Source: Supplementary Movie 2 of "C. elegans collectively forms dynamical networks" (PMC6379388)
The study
The authors grow very large numbers of the nematode C. elegans on dog food agar, film how the worms behave as a group, and test how surroundings (substrate, humidity, worm density) and genetically determined motility affect this. They also compare the worms with an agent-based model.

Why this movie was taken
It looks at individual worms meeting each other under two humidities. Wild-type dauer larvae on the inner surface of a Petri plate lid are imaged from above, without a fluorescent marker; worms appear bright on grey. Left panel: low humidity. Right panel: high humidity. Humidity was raised by warming the plate bottom from 23 to 26 °C, so that water evaporated from the agar. Both panels are contrast-enhanced crops of a larger movie. Magenta circles were added by the authors to point out some worms. The large bright and dark background patches are not labelled. The printed clock runs from 0.0 to 381.3 s; the methods give 1 frame per s, and playback is 100 times real time. Scale bar 1 mm.

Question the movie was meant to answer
Does ambient humidity affect how worms behave when they meet, and if so, how?

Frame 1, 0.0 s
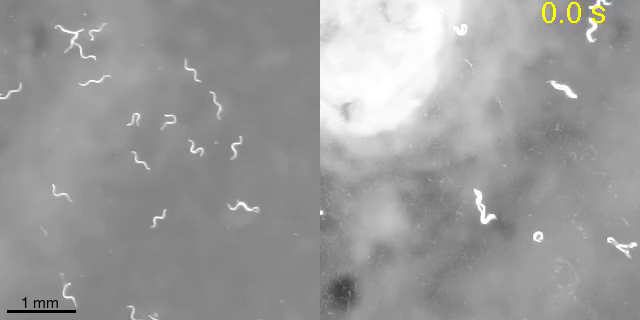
These are dauer larvae, the slender, non-feeding, stress-resistant alternative third stage of C. elegans. A dauer crawls when dorsal and ventral body-wall muscles contract alternately, sending bends along the body that push against the surface. On a lid, a thin water film probably holds each worm by surface tension and supplies that grip. When two worms touch, their menisci can merge and capillary force can pull them side by side, while their own muscles work to pull them apart. Humidity should alter the film and so could shift this balance. Active responses to touch, to chemical cues or to the warming used to raise humidity could also contribute.

At low humidity, most of the larvae, each roughly 0.4–0.5 mm long, lie singly in the S-shaped or hooked postures of crawling and turning. A few already touch: several meet in a branched group, and one thicker, looped form is probably an overlapping pair. At high humidity there are fewer, thicker objects, some probably worms lying alongside one another, plus a V-shaped form and small rings that suggest tight coiling. The panels therefore differ from the start, although contrast enhancement may exaggerate thickness. A still frame cannot show whether contacts last; that needs individual encounters followed over time.

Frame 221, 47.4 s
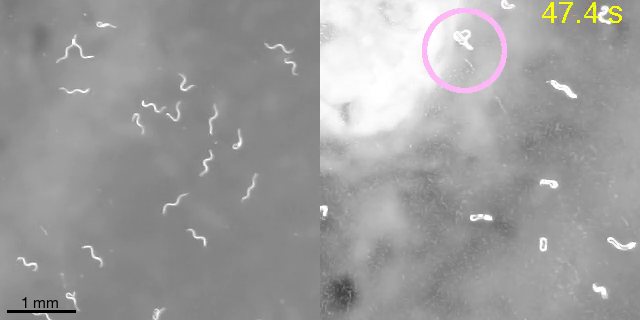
The low-humidity larvae mostly keep crawling after they touch. About half a dozen gather in a loose central cluster between about 16 and 32 s, then spread out again by 47.4 s, so their undulation is probably strong enough to break most contacts. Not all break: the branched group loses members but still holds a three-armed remnant.

At high humidity the larvae bend actively but often gain little ground. One repeatedly opens and closes its ring, and by 47.4 s a few are folded into narrow loops, probably because a thicker film lets the body stick to itself or slip; an active turning response is also possible. In the circled encounter, a second worm comes out of the bright patch and closes on the first at about 28 s, and the two remain entangled at 47.4 s. Other contacts do end: the central pair parts by 7.8 s, and one worm leaves the V-shaped group by 39.6 s. Humidity therefore does not make every contact permanent.

The separated worms still look thick, so my earlier use of thickness as a sign of pairing was unreliable.

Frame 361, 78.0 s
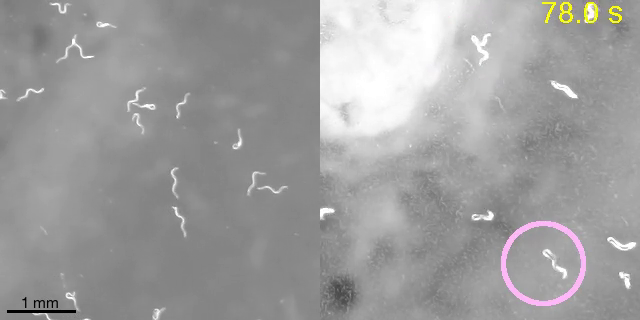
Both humidities allow worms to meet and part, but the circled high-humidity encounters last longer. At low humidity, two crawling larvae meet at 57.8 s, overlap at 63.0 s and are apart by 67.6 s, so body-wall muscle probably overcomes the weak film force within seconds. The three-armed remnant keeps the same posture throughout, so its members are probably quiescent; I should not have treated it as a failure of active worms to pull free.

At high humidity, the first circled pair keeps bending and drifts, yet is still a forked, joined form at 78.0 s, about 50 s after meeting. A third, slender larva reaches that pair at about 72.5 s, crosses it and is away by about 75 s, so the same water that holds the pair does not trap every visitor. One neighbour touches the ring-forming worm at about 57 s and is clear by about 60 s. Another larva then reaches that worm: they lie side by side at 72.8 s, then slide into an extended, still-connected form. Sliding without release fits a film that resists separation more than shear, though mutual gripping or touch responses remain possible.

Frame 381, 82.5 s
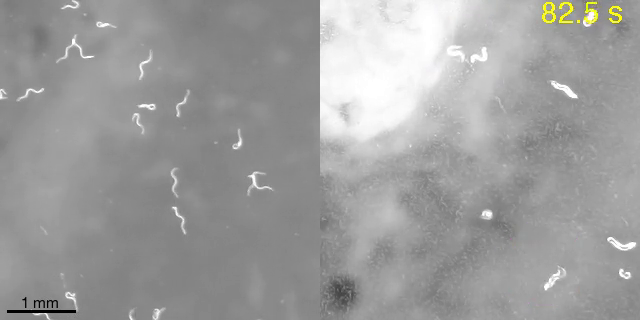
Wet contacts turn out to be reversible: at high humidity the first circled pair, the forked form near the large bright patch, stays joined until about 79.9 s and then parts. By 82.5 s the two larvae lie as separate curled bodies, after roughly 52 s together. Continued bending probably peeled them apart at a narrow contact, where less film has to be broken. The second circled pair does not release. Its members slide from end to end into a side-by-side form, fold over each other, then stretch out again still joined, which supports easy shear with hard separation.

Single larvae also contact themselves: one hooked worm winds into a compact ring by 81.9 s. Two others stay unchanged, each outlined by a pair of bright edges. They span about 0.45–0.5 mm, a whole larval length, so they are more likely straight, quiescent larvae with water along both flanks than bodies folded in half.

At low humidity, a crawling larva leaves its looped neighbour by about 80.6 s and moves off. Another pushes further across its partner and remains in contact at 82.5 s, so dry contacts are not all momentary.

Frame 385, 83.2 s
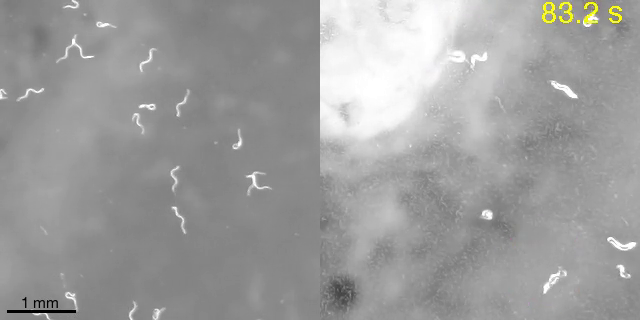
The wet pair that had just parted stays apart. Beside the large bright patch, one larva changes from an arch into a hairpin whose open ends point toward the patch, while its former partner stays folded and barely moves. The faint line between them keeps its place as the hairpin forms, so it is more likely a mark or residue on the surface than tissue still joining them. The first larva's muscles are clearly working, but in this moment the effort goes into folding its own body. A thick film that gives poor grip or holds body to body could do this; an active turn would look similar.

Elsewhere at high humidity, a small curled larva opens its coil and the second circled pair reshapes without separating. The two water-outlined larvae hold still.

At low humidity, several single larvae each advance by less than about 0.1 mm along their own body tracks, so bending there is converted into travel. The three-armed remnant is again motionless. Under a second is too short to compare contact lifetimes.

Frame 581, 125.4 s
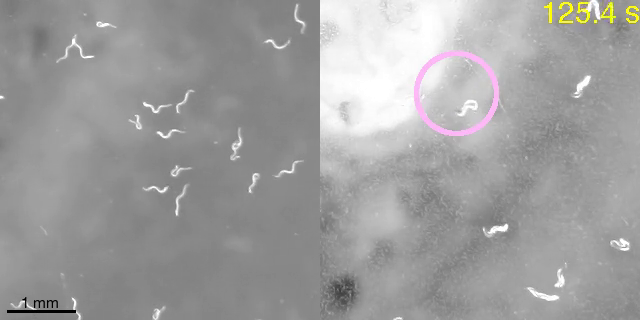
The wet larvae both break and make contacts here. By 90.3 s the second high-humidity pair has parted, about 17 s after it joined, its members staying close by, and a curled neighbour that reaches the still larva at the side at about 88 s is gone after roughly 20 s. Beside the bright patch, three larvae mingle. Two of them close on each other at about 116 s, fork, overlap and slide into alignment, while the third retreats into the patch. By 125.4 s the two lie flush as one thick, double-edged S, so a new wet pair has formed and has held for about 9 s.

The upper still larva bends and shifts after about 100 s, and the coil also opens, so water around a body does not stop it from moving.

At low humidity, a crawler touches a resting larva at about 116 s and is apart by about 124 s, and the right-hand branched contact dissolves, probably by undulation. Yet one larva joins the hooked worm by about 97 s and remains entangled. Contact lifetimes therefore overlap between humidities, and quiescent partners may prolong dry contacts.

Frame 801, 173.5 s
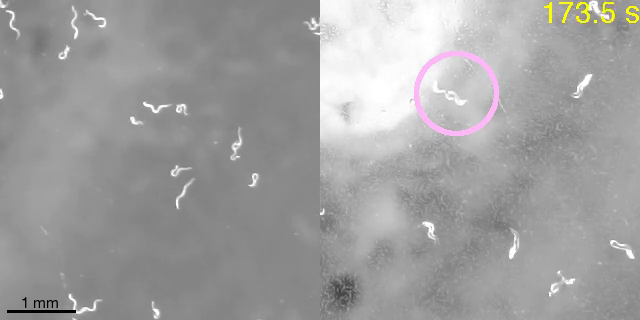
Free larvae in both panels can travel, and contact or turning is what halts many of the wet ones. At high humidity an unpaired larva, probably entering from outside the field, covers almost 0.9 mm between 165.0 and 173.5 s. That is close to the roughly 0.1 mm/s of a dry crawler leaving the central group, so my idea that wet film generally gives poor grip is weakened.

The circled pair by the bright patch twists and refolds almost in place, and draws out by 173.5 s into a chain longer than one larva, with a looped end. No other larva reaches it in this interval, so the two have been bending together without release for almost a minute. Two neighbours near the lower edge meet at about 169 s, tangle and form a cross-shaped contact.

The low-humidity larvae meanwhile become very quiet: by about 146–164 s only a small part of the group is moving. The long-motionless three-armed group then opens between about 152 and 157 s and proves to be just two larvae. Their quiescence was reversible; movement probably broke the contact. The entangled hooked group barely changes, consistent with dry contacts persisting when muscles are still.

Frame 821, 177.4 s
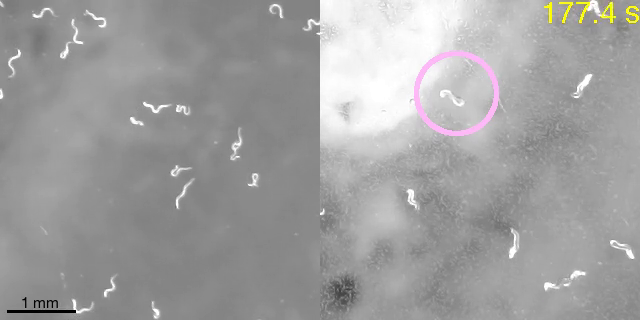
In these four seconds, dry contacts give way to crawling larvae while wet contacts slide and hold. At low humidity, one larva crawls out of a tangle at the edge of the field and moves off at roughly 0.15 mm/s, and another leaves a group near the lower edge by about 176 s. A third closes onto a small looped neighbour. Most central larvae stay still, so separation again depends on active muscle.

At high humidity, the cross-shaped contact folds, then draws out into a chain about 0.6 mm long with a narrow waist, too long for one larva and so probably two joined near their ends. The circled form collapses from a chain into a ring within about 1.3 s, then reopens as an S, consistent with two larvae sliding easily along a shared water film. The water-outlined larvae hold still.

The wet traveller still covers about 0.13 mm/s. It now shows two parallel bright edges, but it is no longer than a single larva, about 0.4 mm, and its head end stays one solid body. The edges are therefore probably the margins of the water it drags along, so a wet body need not be paired to look doubled.

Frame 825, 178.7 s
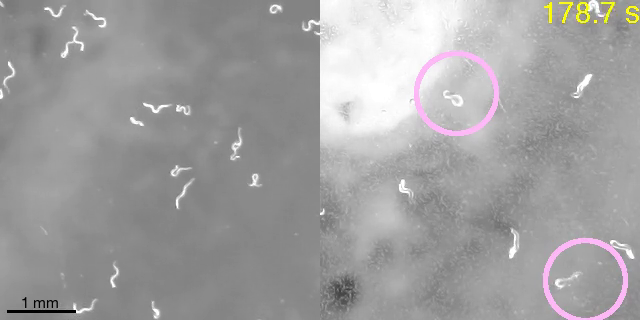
The newly circled wet pair, the former chain, contracts without separating. Within about 0.6 s it shortens from roughly 0.6 to 0.45 mm, and by 178.7 s one end has rounded into a hook. The larvae probably slid over each other while body-wall muscle folded them, with the water film resisting separation more than shear. At this shorter length, shape alone no longer proves there are two worms.

The other circled form goes from S to arch to looped ring almost in place, again bending without travelling. The lone wet traveller still covers about 0.14 mm/s with water edging its body, so a film thick enough to be visible does not halt crawling. The still larvae do not move.

At low humidity, free larvae crawl at a similar 0.14–0.18 mm/s. One in the upper-left contact slides along its partner without leaving. A lone dry larva also closes from a hook into a ring, so coiling does not require a thick film and may be an active turn.

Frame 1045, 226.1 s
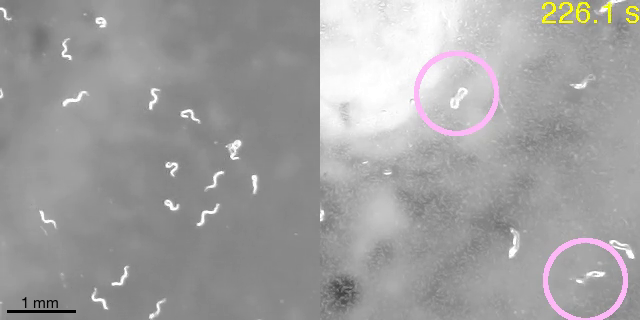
The low-humidity larvae begin to wake, and at the same time their bright outlines widen: median width rises from about 36 to 45 µm while fixed marks on the surface stay equally sharp. Water is probably collecting around them, so this panel is slowly becoming moister. The looped larva at the centre, still since about 95 s, reshapes after about 217 s and is clearly a single hooked worm at 226.1 s. The straight larva beside it, still until after 194 s, also bends. A three-larva cluster near the upper edge forms and disperses within about 16 s. A crawler touches the long-motionless tangle at about 221.6 s, slides past and is clear by 226.1 s; the tangle begins to reshape as it arrives and becomes more compact, so contact may rouse still worms.

At high humidity, larvae stay active without releasing. The lower circled form folds, extends, folds and stretches again to about 0.55 mm with a narrow middle, so two joined larvae are again more likely than one; that contact has lasted about 57 s. The pair by the bright patch stretches beyond one body length at about 217 s, then refolds into a narrow loop, still together after about 110 s. The upper still larva bends after about 210 s, while the other two stay straight.

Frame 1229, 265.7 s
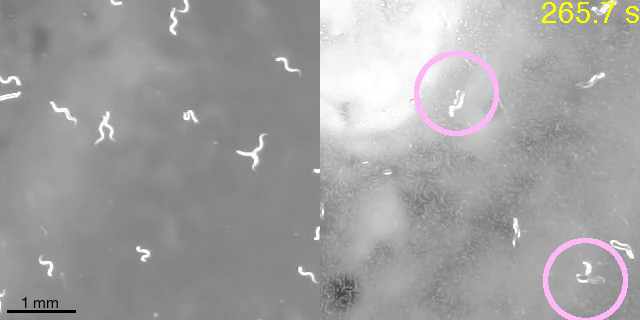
At low humidity the larvae become almost uniformly active, and the lasting contacts dissolve. The long-motionless tangle has come apart by 232.6 s, leaving one hooked larva near its site as the other crawls off, about 11 s after a passing crawler touched it; the order fits arousal by touch, but larvae elsewhere wake as well. Their outlines have widened further, to about 52 µm, so a general change such as more water or warmth could also have roused them. Later meetings are brief: an end-to-end pair has parted by 239.1 s, and a T-shaped contact seen at 246.2 s is gone by 252.7 s. The larvae crawl out of the centre, leaving it nearly empty, and form new branched contacts elsewhere whose lifetimes cannot yet be judged. A ringed larva also uncoils, between 239.1 and 246.2 s.

At high humidity, strong bending still yields little travel in the circled forms. The lower one folds, stretches to about 0.6 mm and ends as an upright arm joined to a looped one, so if it is a pair, as seems likely, it has held for about 97 s. The pair by the bright patch also refolds in place. The middle still larva wriggles and curls after about 235 s, so its earlier stillness was not permanent; only the larva at the side remains unchanged.

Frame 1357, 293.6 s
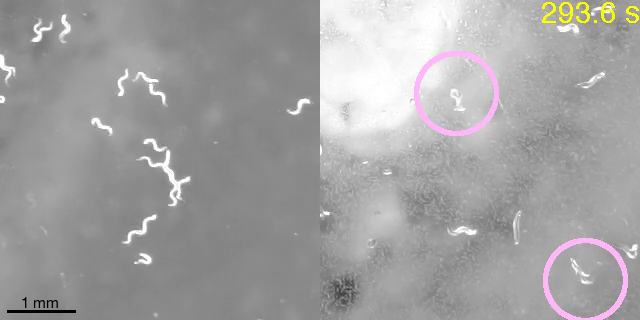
At low humidity, the more active larvae meet more often, so short contacts overlap into transient clusters. Both branched contacts from 265.7 s have gone by 270.3 s. Near the upper edge, one larva meets another at 265.7 s, aligns along it, slides its whole length and crawls off by about 274 s, leaving its partner straight and still until about 284 s. Crawlers then converge on the nearly empty centre: one reaches the coiled larva by 280.0 s, and by 284.5 s that group has broken up. Side-by-side and branched contacts nearby keep rearranging into a branched chain of roughly four or five larvae at 293.6 s. Frequent arrivals probably sustain the cluster more than strong adhesion, though capillary attraction may help align bodies.

At high humidity, the lower circled form still folds and stretches without clear separation; if it is the same pair, it has held for about 125 s. The form by the bright patch closes into a ring and reopens in place. The middle larva straightens again by about 280 s and lies still at its full length of about 0.5 mm, edged by water. Another water-edged traveller, one body long, covers about 0.14 mm/s from 284.5 to 293.6 s, again showing that a wet larva can crawl well when alone.

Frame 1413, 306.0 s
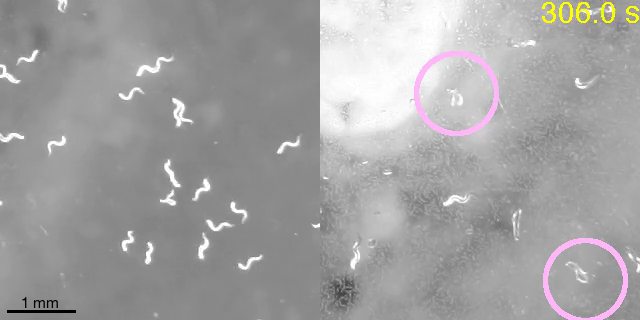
At low humidity, the branched chain is a passing traffic jam, not a stable clump. Two larvae have peeled off its lower end by 297.5 s, more crawl away soon after, and by about 304 s only a nearly straight larva remains there, beside a small tangle. A T-shaped contact at 301.4 s has also parted by 304.0 s. A new side-by-side group has formed by 306.0 s, so meetings continue while individual bonds fail, probably because undulation breaks them. These larvae are now edged about twice as broadly as at the start, so brief contact here no longer means a dry surface.

At high humidity, the lone traveller touches the still middle larva at about 297.5 s, slides along its upper end and is clear by 301.4 s, heading back at about 0.17 mm/s. The middle larva stays straight, so the crawler alone breaks this contact. Another thick wet body enters and covers about 0.14 mm/s.

Both circled forms keep refolding in place. The lower, probably a pair, has now held for about 137 s and the upper for about 190 s, so persistence may depend on how bodies align as well as on the film.

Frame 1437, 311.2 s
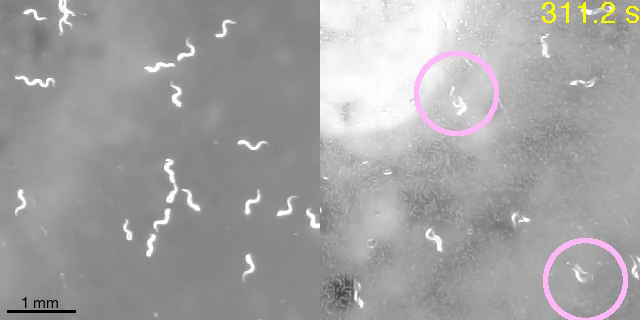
At low humidity, crawling quickly undoes new contacts. The side-by-side group seen at 306.0 s separates by 307.3 s, and one larva speeds off at about 0.2 mm/s. Two larvae lower down touch near 306.6 s and are apart by 308.6 s. One crawler brushes a coiled larva below the straight one, then moves on by 311.2 s. The coiled larva has uncoiled by then and touches the straight larva, which has also begun bending; contact may have prompted both, though the bending starts about when the crawler arrives. My "small tangle" there was probably this one coiled larva. The upper-edge branched group is the exception and persists.

At high humidity, bending again reshapes the circled bodies more than it separates them. The form by the bright patch closes into a ring and draws out into an S, while the lower one, if still the same pair, has held for about 142 s. The middle larva, touched earlier by the traveller, bends into an angled form after about 309 s; that is some 8 s after the visitor left, so touch is only a possible trigger. The traveller turns but still covers about 0.13 mm/s.

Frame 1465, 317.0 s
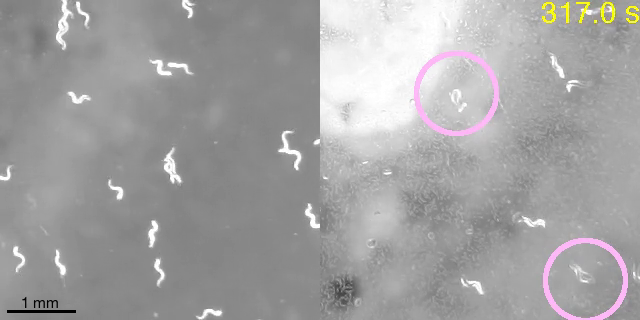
Dry larvae also align and slide along each other, but crawling carries some of them past. At low humidity, the lower two touch by 311.8 s, lie side by side at about 313 s, slide to an end-to-end contact by 315 s and are apart by 317.0 s. The traveller covers roughly 0.13 mm/s past a partner that barely moves. Side-by-side sliding is therefore not peculiar to the high-humidity panel; release distinguishes this case. Above them, another larva joins the straight and recently uncoiled pair, and the three are compactly bundled by about 315 s. Capillary alignment is plausible, the more so because the larvae are now broadly edged, probably by water; whether this bundle lasts cannot yet be judged.

At high humidity, the form by the bright patch again rings and reopens in place, and the lower one, probably still a pair, has held for about 148 s. The lone traveller keeps crawling at about 0.15 mm/s, and the angled middle larva straightens and shifts slightly. Two other bodies near the upper edge have closed on each other.

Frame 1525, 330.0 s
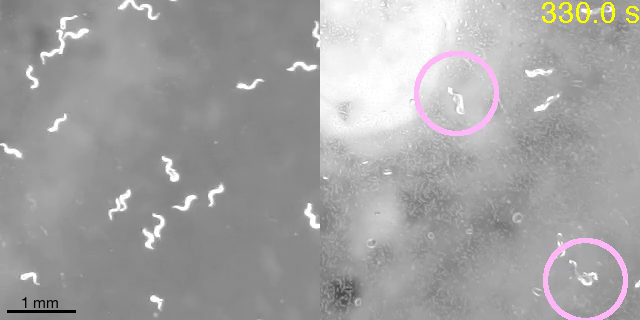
At low humidity, active crawling again dismantles contacts, but unevenly. One larva pulls out lengthwise from the three-worm bundle at about 319 s and is free by 321.6 s, while the other two reshape and stay joined. The bundle was therefore short-lived, although one pair within it outlasts the departure. Another two larvae approach at 325.5 s, overlap at 328.1 s and are apart by 330.0 s. The upper-edge group persists by exchanging members, more like traffic than a fixed bond.

At high humidity, the lone traveller covers about 0.12 mm/s until it meets the lower circled form at about 328 s. By 330.0 s they appear merged into one hooked tangle, probably drawn together by a shared film, so that pair, held for about 160 s until then, can no longer be followed separately. Two bodies near the upper edge come close enough to touch, then draw clearly apart by 328 s, so not every wet encounter traps. The middle larva has crawled off its old site, while the form by the bright patch refolds in place.

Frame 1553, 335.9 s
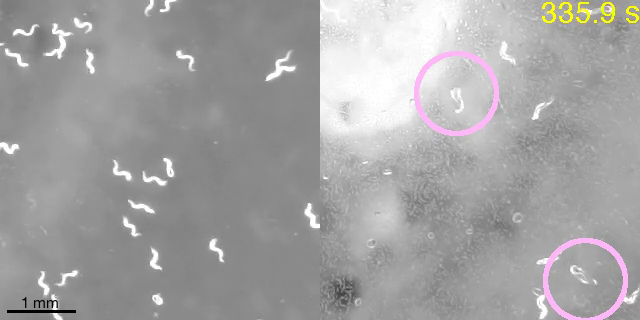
Undulation keeps undoing contacts at low humidity. The central side-by-side pair has parted by 332.0 s. Below it, one larva leaves an overlapping partner, meets an oncoming crawler by 331.3 s, and is apart again by 333.3 s. In the pair left from the three-worm bundle, one larva draws out lengthwise after 332.0 s and is barely touching, if at all, by 335.9 s, so that pair outlasted the first departure by about 15 s. The upper-right larvae instead join end to end by 332.0 s, slide into overlap and remain crossed.

At high humidity, the lower tangle also opens: a thick body, probably the traveller, pulls away by 333.3 s, after roughly 5 s of contact. My suggestion that a shared film had merged them overstated the hold. A looped form stays behind, refolding in place, but whether it is still the original pair is unclear. The form by the bright patch also refolds, while an upper body covers about 0.09 mm/s. Arriving bodies can therefore escape even where some forms stay put.

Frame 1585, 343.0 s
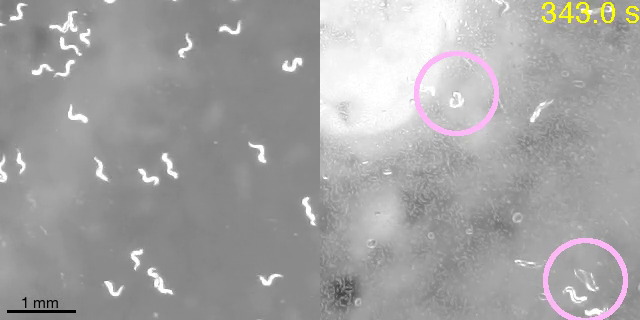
Active crawling again limits dry contacts, and resting larvae set the exceptions. At low humidity, the crossed upper-right pair slides nearly end to end by 337.2 s and is clearly apart by 339.8 s, roughly 8 s after joining. Two larvae in the upper middle touch near 340.4 s and part by 341.7 s. Lower down, a crawler reaches a coiled larva, which extends as they meet; by 343.0 s they lie side by side, probably aligned by capillary force. The upper-left cluster gains and loses members. A lone larva coils and reopens within about 5 s, as expected for a turn.

At high humidity, the form by the bright patch alternates between loop, zigzag and ring with almost no travel, and a second body reaches its surroundings by 343.0 s. Two thick bodies also converge on the lower looped form, without clear merging, while an upper one leaves at about 0.1 mm/s. Encounters are therefore still being renewed by free crawlers, around forms whose bending does not carry them away.

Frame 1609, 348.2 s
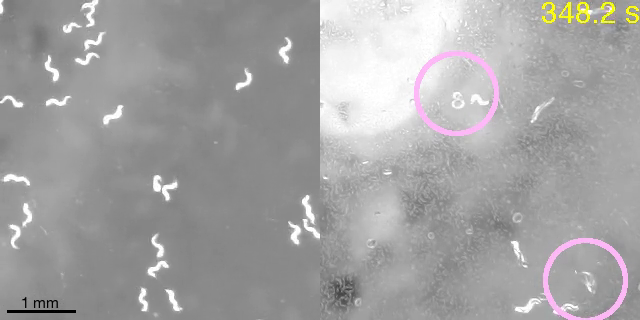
Wet contact again proves passable for a moving larva while the resident form stays put. At high humidity the larva beside the bright patch reaches the circled form after 343.7 s. They make one compact tangle until about 346.3 s, then a wavy body draws out on the far side and is separate by 348.2 s. Its path implies about 0.15 mm/s, so it is probably the visitor crawling straight across, although an exchange with a resident cannot be excluded. What remains is a figure-eight, again bending without travel. In the lower circle, two thick bodies touch each other, then part by 347.6 s and move off; the looped form refolds where it was.

At low humidity, two upper-left larvae join by 345.0 s and part by 346.3 s. One brushes an oncoming crawler and is clear by 347.6 s. The lower side-by-side pair becomes part of a brief cluster that disperses, leaving two larvae nearly end to end. A central larva coils before its neighbour touches it, so here coiling is not a response to contact.

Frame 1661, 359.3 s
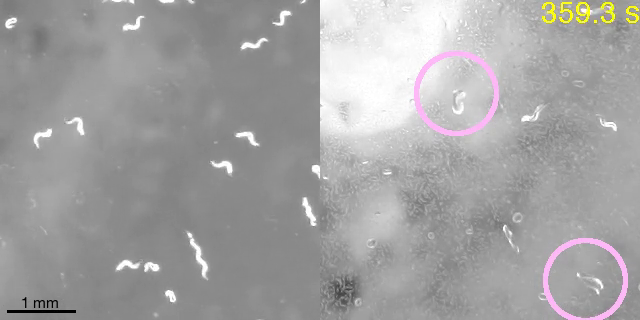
A moving larva again passes through wet contacts while resident forms stay behind. At high humidity, the body that had just emerged from the circled tangle keeps the same heading. It meets a nearly straight, quiet body around 352 s, overlaps it at 354.1 s and is clear on the far side by 356.0 s, averaging roughly 0.17 mm/s. That steady course supports my reading that it was the visitor crossing the circled form. The quiet body stays straight at first but is bending by 359.3 s; the touch may have roused it, though the delay leaves coincidence possible. Both circled forms keep looping and opening with little travel.

At low humidity, the central pair breaks up by about 352 s. Two larvae then meet nearly end to end, loop together at 354.1 s, align side by side, and slide into a chain about 0.7 mm long, still joined at 359.3 s. Capillary alignment with easy sliding fits here too; release cannot yet be judged. Most other larvae crawl apart, and the upper-left cluster disperses.

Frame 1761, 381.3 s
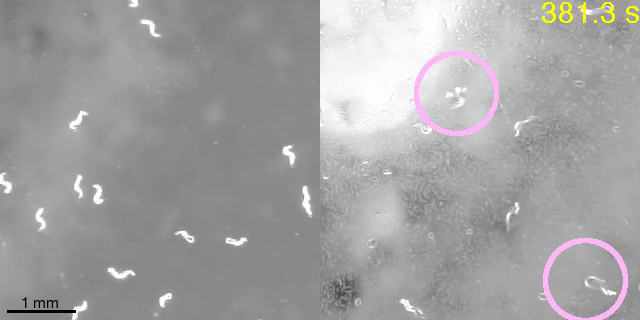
Low-humidity larvae meet repeatedly and separate within seconds as long as one partner crawls. The chain left unresolved at 359.3 s has parted by 363.2 s. A crawler arriving from the side crosses one of the larvae nearby at 374.2 s and is clear by 377.4 s, though both then fold. A branched upper-left contact at 377.4 s is gone by 381.3 s. At the right edge, a visitor joins an almost motionless larva, slides nearly end to end and leaves it in place by 381.3 s. A resting partner therefore need not prolong contact if the other is moving.

At high humidity, both circled forms keep folding and opening without travelling. The upper ends as a compact, several-armed shape, as expected for at least two larvae, and no separation has been seen since two joined there at about 116 s, although a visitor could have changed places. The lower ends as a loop with a tail.

Overall, the longest active entanglements occur at high humidity, probably through stronger capillary hold, but release remains possible. Water is not a complete explanation: the low-humidity larvae are now more than twice as broadly edged as at the start, about as broad as the wet larvae were at first, yet they still part. Warming, touch responses and different local surfaces are not separated here.

